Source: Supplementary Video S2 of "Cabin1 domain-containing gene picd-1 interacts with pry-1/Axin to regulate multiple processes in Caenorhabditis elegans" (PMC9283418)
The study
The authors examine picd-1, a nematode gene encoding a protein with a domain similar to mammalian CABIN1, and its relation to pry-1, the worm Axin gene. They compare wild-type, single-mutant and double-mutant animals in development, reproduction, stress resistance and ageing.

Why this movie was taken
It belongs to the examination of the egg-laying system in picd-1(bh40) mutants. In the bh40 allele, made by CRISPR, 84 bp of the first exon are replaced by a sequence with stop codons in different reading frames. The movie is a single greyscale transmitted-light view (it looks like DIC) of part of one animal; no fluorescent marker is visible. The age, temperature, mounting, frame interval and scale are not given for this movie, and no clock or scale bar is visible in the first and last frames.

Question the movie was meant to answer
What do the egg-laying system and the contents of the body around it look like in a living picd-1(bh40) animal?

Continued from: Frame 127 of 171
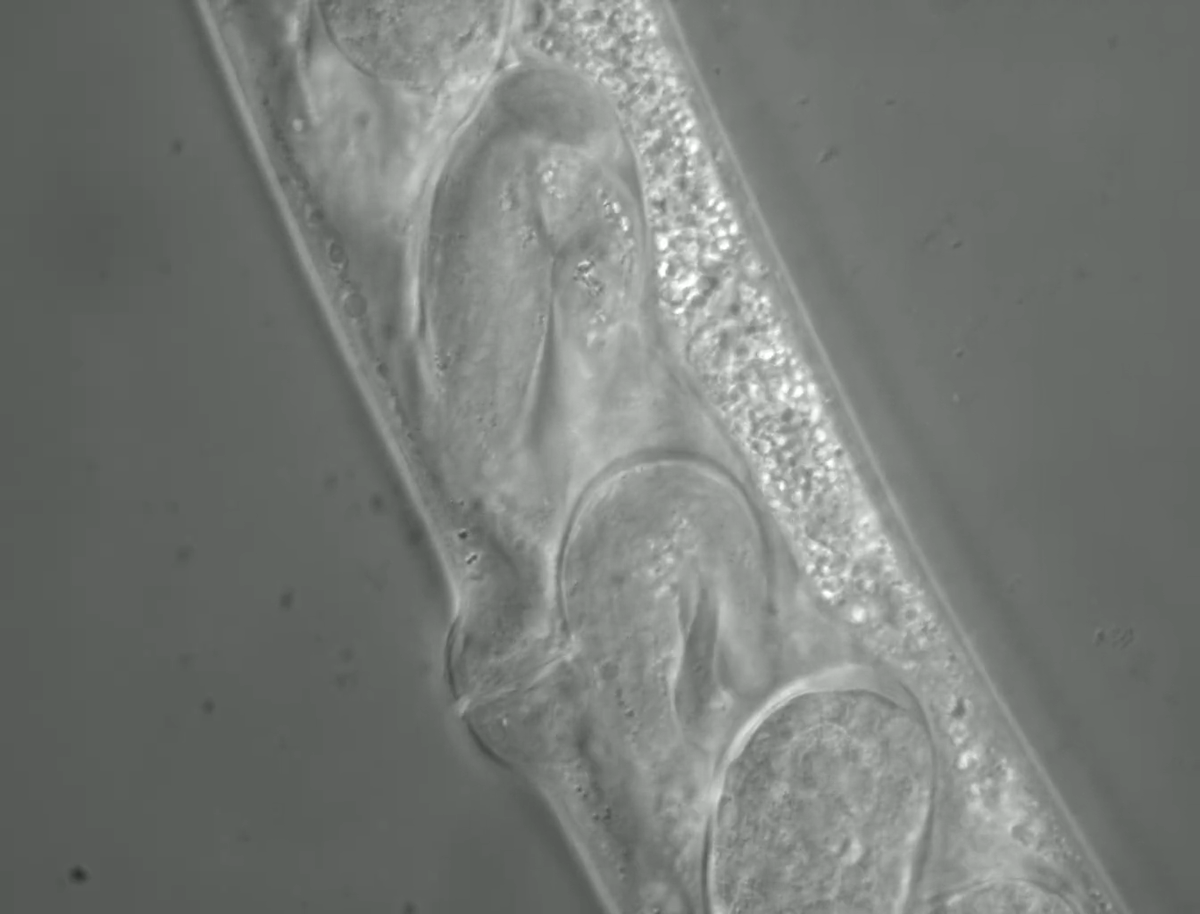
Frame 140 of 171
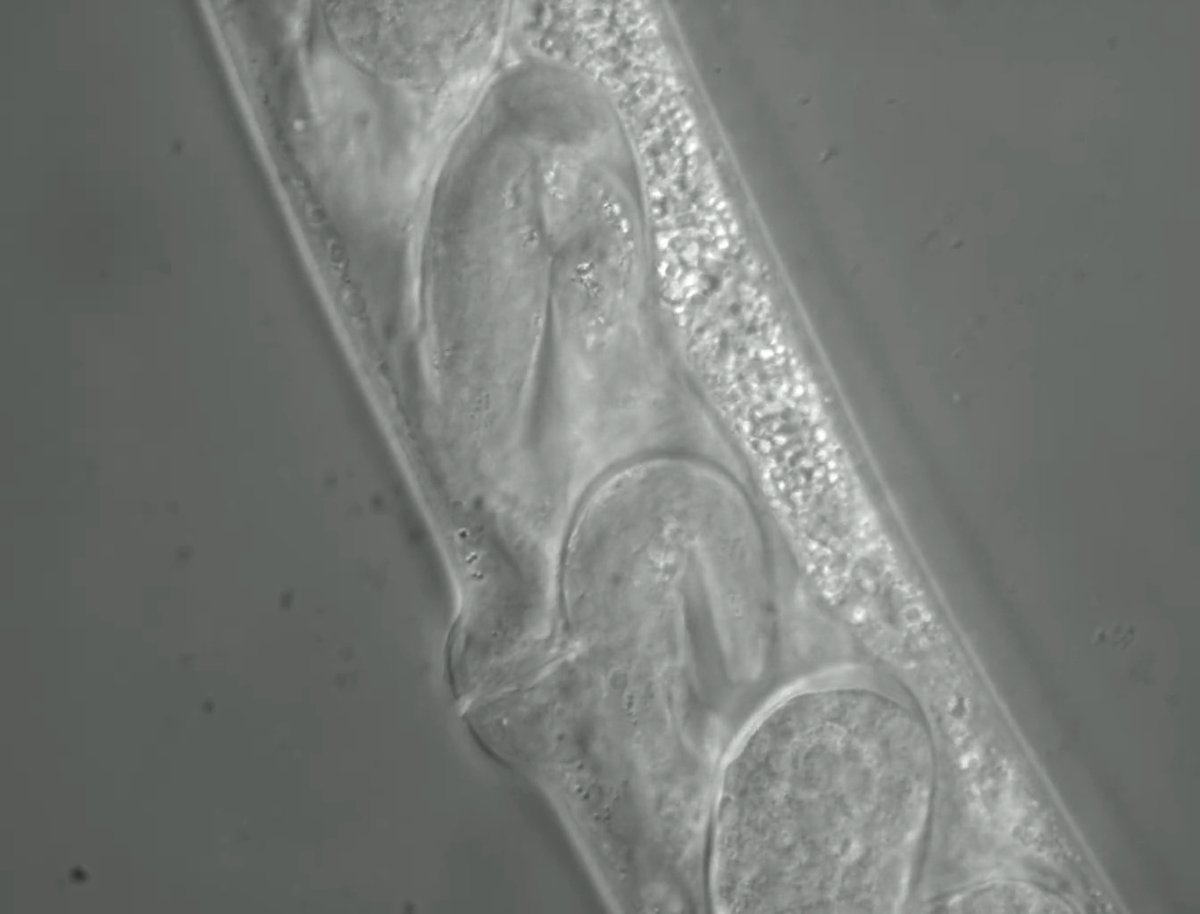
The embryo beside the vulva has clearly become active again, straightening its dorsal limb until the limb and its blunt end stand out sharply. The pocket between its limbs first slants and lengthens toward the rounded egg, while a second body contour lies across its inner end. Within a few frames that contour clears and the dorsal limb's curved inner edge pulls straight. The limb then appears as a smooth finger ending just short of that egg, a posture it largely holds. The eggshell arc and the mother's intestinal granules stay nearly steady during this step, so body-wall muscle activity is the likely cause, which strengthens the tentative reading of the last interval.

The blunt end itself barely travels, since it was already lying close to the egg; the limb's sides are what move. This is probably the same end that curled and slid back earlier, as it has stayed near this place along the same limb. Its smooth, blunt outline doesn't decide between head and a foreshortened tail.

The larger folded animal and the rounded egg barely change. The vulva stays protruding and closed, so this renewed activity again brings no visible laying effort.

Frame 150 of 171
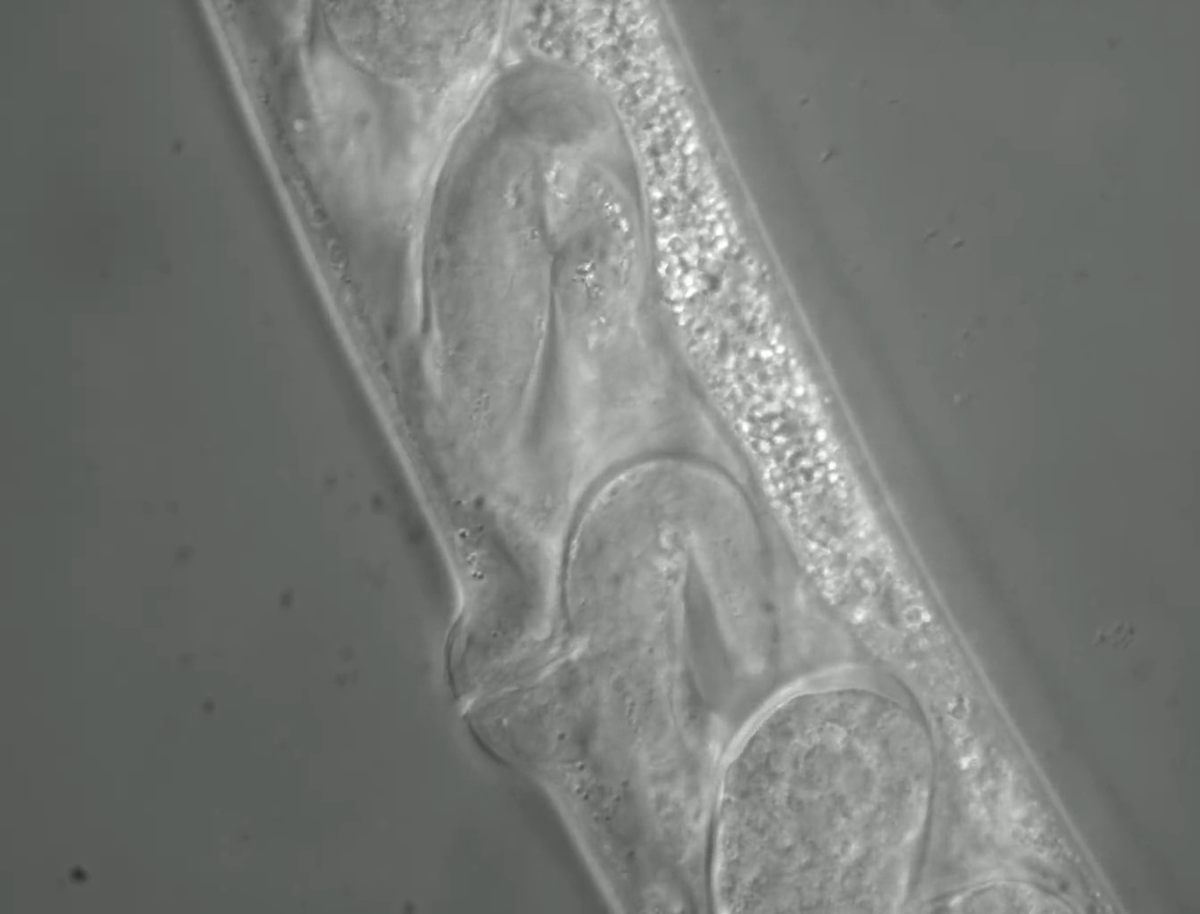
The embryo beside the vulva is mostly holding the extended posture it had just reached. Its dorsal limb stays straight and finger-like, with the blunt end still just short of the rounded egg, and the granules at the inner bend keep roughly their places. The only change is slight: the pocket between the limbs ends a little wider and more wedge-shaped, as though the dorsal limb had settled toward the shell. A small adjustment in body-wall muscle tone could do this. However, texture along the mother's ventral wall and inside the rounded egg also shifts a little, so a slight depth change may account for part of it. Another hold after a bout of movement again fits intermittent activity, though not necessarily a regular rhythm.

The larger folded animal keeps its cleft and probable gut granules almost unchanged, so its hatching status remains open. The mother's vulva stays protruding and closed, and no egg moves toward it.

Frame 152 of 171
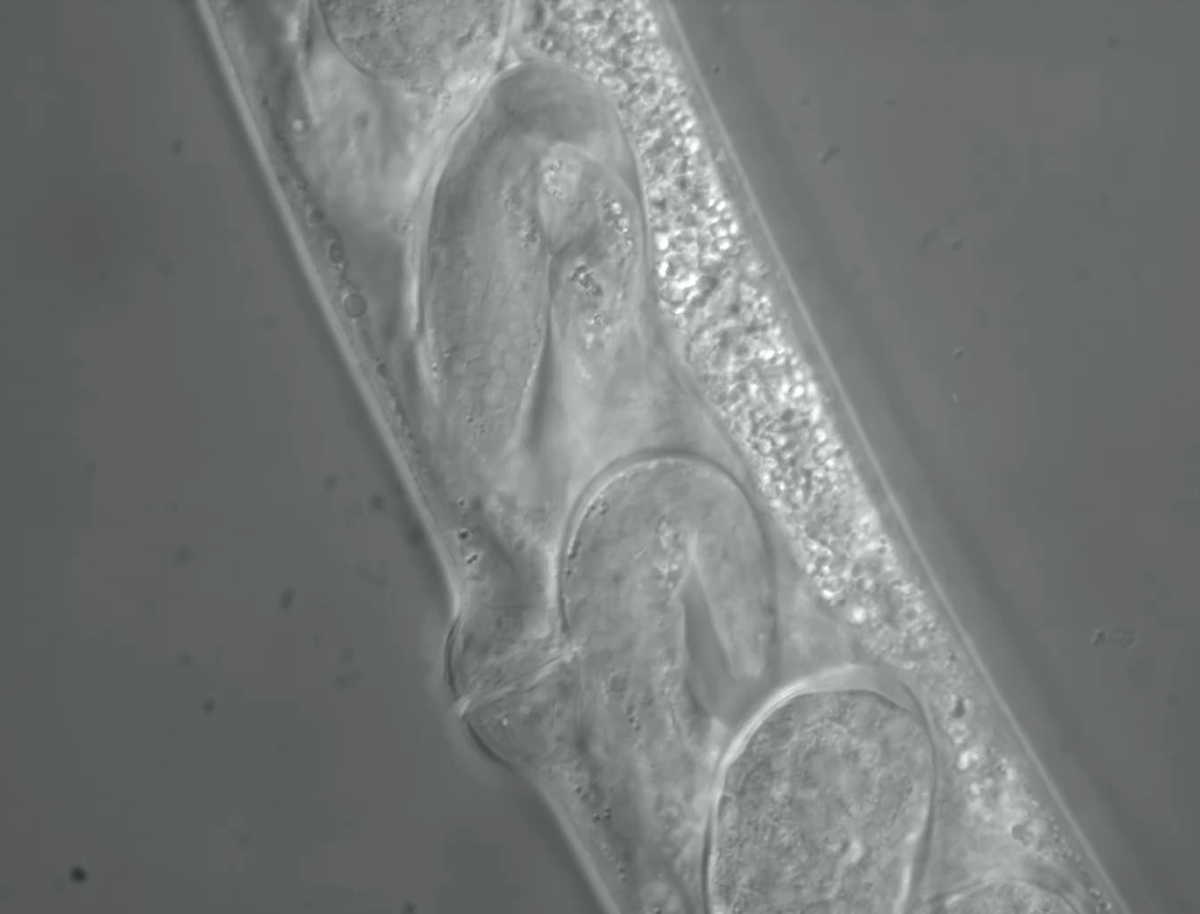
The mother and her retained young hold their postures, and the one abrupt change is a shift in depth, back to about the plane seen before the embryo's dorsal limb settled. Her intestinal granules, ventral body wall, eggs and both folded young all change texture over two successive frames while their outlines stay put. A focus shift or slight maternal roll explains this better than contraction. The embryo beside the vulva keeps its dorsal limb straight and the pocket between its limbs open, so its quiet hold continues; the granules newly resolved beneath its shell are not evidence of movement.

This plane shows a faint mosaic of small rounded units in the larger folded animal's ventral limb, probably cells of its body, which fits organized tissue but doesn't settle hatching. Small round bodies also appear along the mother's ventral body wall; they could be nuclei or droplets, and this view can't tell which. Her vulva remains protruding and closed, with no egg entering it.

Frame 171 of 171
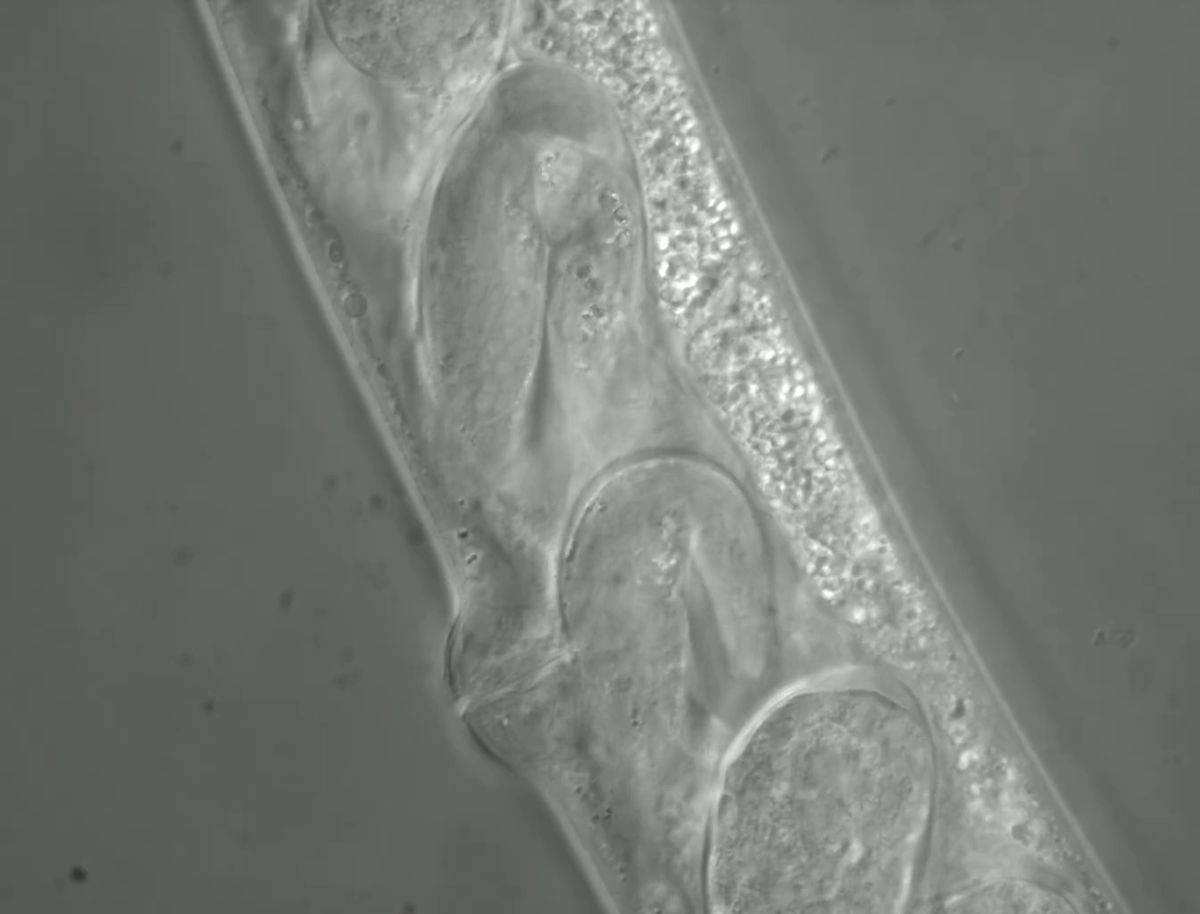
The larger folded animal is now the more active of the two, making a slow, small movement while its neighbour rests. Its probable gut granules regroup step by step in the dorsal limb and near the bend, while the cell mosaic in its ventral limb stays visible and its outline and cleft barely shift. The mother's intestinal granules hold nearly steady, so gut movement or a slight roll of that limb fits better than a depth change. This supports its being alive, but hatching remains unresolved.

The embryo beside the vulva keeps its dorsal limb extended, with only slight changes in the groove and granules, so its quiet hold continues.

The vulva stays protruding and closed to the end. Across the movie, this picd-1(bh40) mother retains living, muscle-active young beside earlier eggs without visibly laying any. That fits defective egg laying, but one animal cannot show whether vulval structure, muscle or neural drive is at fault.

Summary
In an adult hermaphrodite, vulval and uterine muscles, driven by motor neurons, normally expel embryos at about gastrulation. This mother instead holds two folded, elongated young among at least three less developed eggs, and her crowded uterus confines the intestine to the dorsal side. No clock is shown, so times are frame numbers. The embryo beside the vulva moves inside a fixed eggshell from frames 1–7 onward, mostly by slight rolling or flexing. Its largest movement comes in frames 84–104: a body end curls inward until about frame 93, slides back by 98, and the body repacks at 103–104. It then largely rests until about frame 123, straightens its dorsal limb in frames 131–134, and largely holds that posture to frame 171. Its own body-wall muscles probably drive this, because her intestinal granules stay nearly still during the main movements. Whole-field texture changes in frames 10–18, 110–127 and 150–152 come from depth, but when the plane returns at frame 18 both young have also moved. The larger folded animal keeps its outline while its contents shift, most clearly in frames 10–30, 70–78 and 152–171. The vulva protrudes and stays closed, and no egg is laid.

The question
Partly answered. The movie clearly shows living, muscle-active late-stage young retained beside earlier eggs in a picd-1(bh40) mother: folded bodies are visible from frame 1, and the curl and extension in frames 84–98 shows vigorous movement. The vulval lips bulge throughout, by about a tenth of the body's width, and a thin line crossing them from frame 1 on suggests a closed passage. This fits defective egg laying. The movie does not show a failed laying attempt, and the quiet vulva could be an ordinary pause. One animal of unknown age, without a wild-type comparison, cannot establish frequency, assign cause to picd-1 or separate faulty vulval structure from muscle or neural defects. Hatching inside the mother is not demonstrated.

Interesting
First, the embryo beside the vulva moves almost continuously to frame 104, goes quiet to about 123, moves again at 131–134, then holds. In wild-type embryos, rhythmic pausing about an hour before hatching depends on the RIS neuron (PMC9448323), so these holds could be neural. One or two pauses with no known frame interval cannot show rhythm; longer timed recordings with muscle calcium imaging, compared with laid embryos of the same stage, would test it.

Second, folded young lie beside a rounded egg with no visible folded body, despite sharing the uterus. Staggered ovulation could explain this gap, or the egg could be delayed or dead. I have low confidence in arrest; dissecting the eggs and following division, elongation and hatching would decide.

Third, the larger folded animal has bright granules in a loose row, probably in its gut, and its shell cannot be traced all round. However, it is no wider than the neighbouring rounded egg, a thin layer lies along its flank from frame 1, and it stays folded throughout, so it is probably still inside a shell. If it hatches there, the mother risks internal hatching. Confidence is moderate for gut, low for hatching already; polarized light, focal stacks and continued filming would test both.

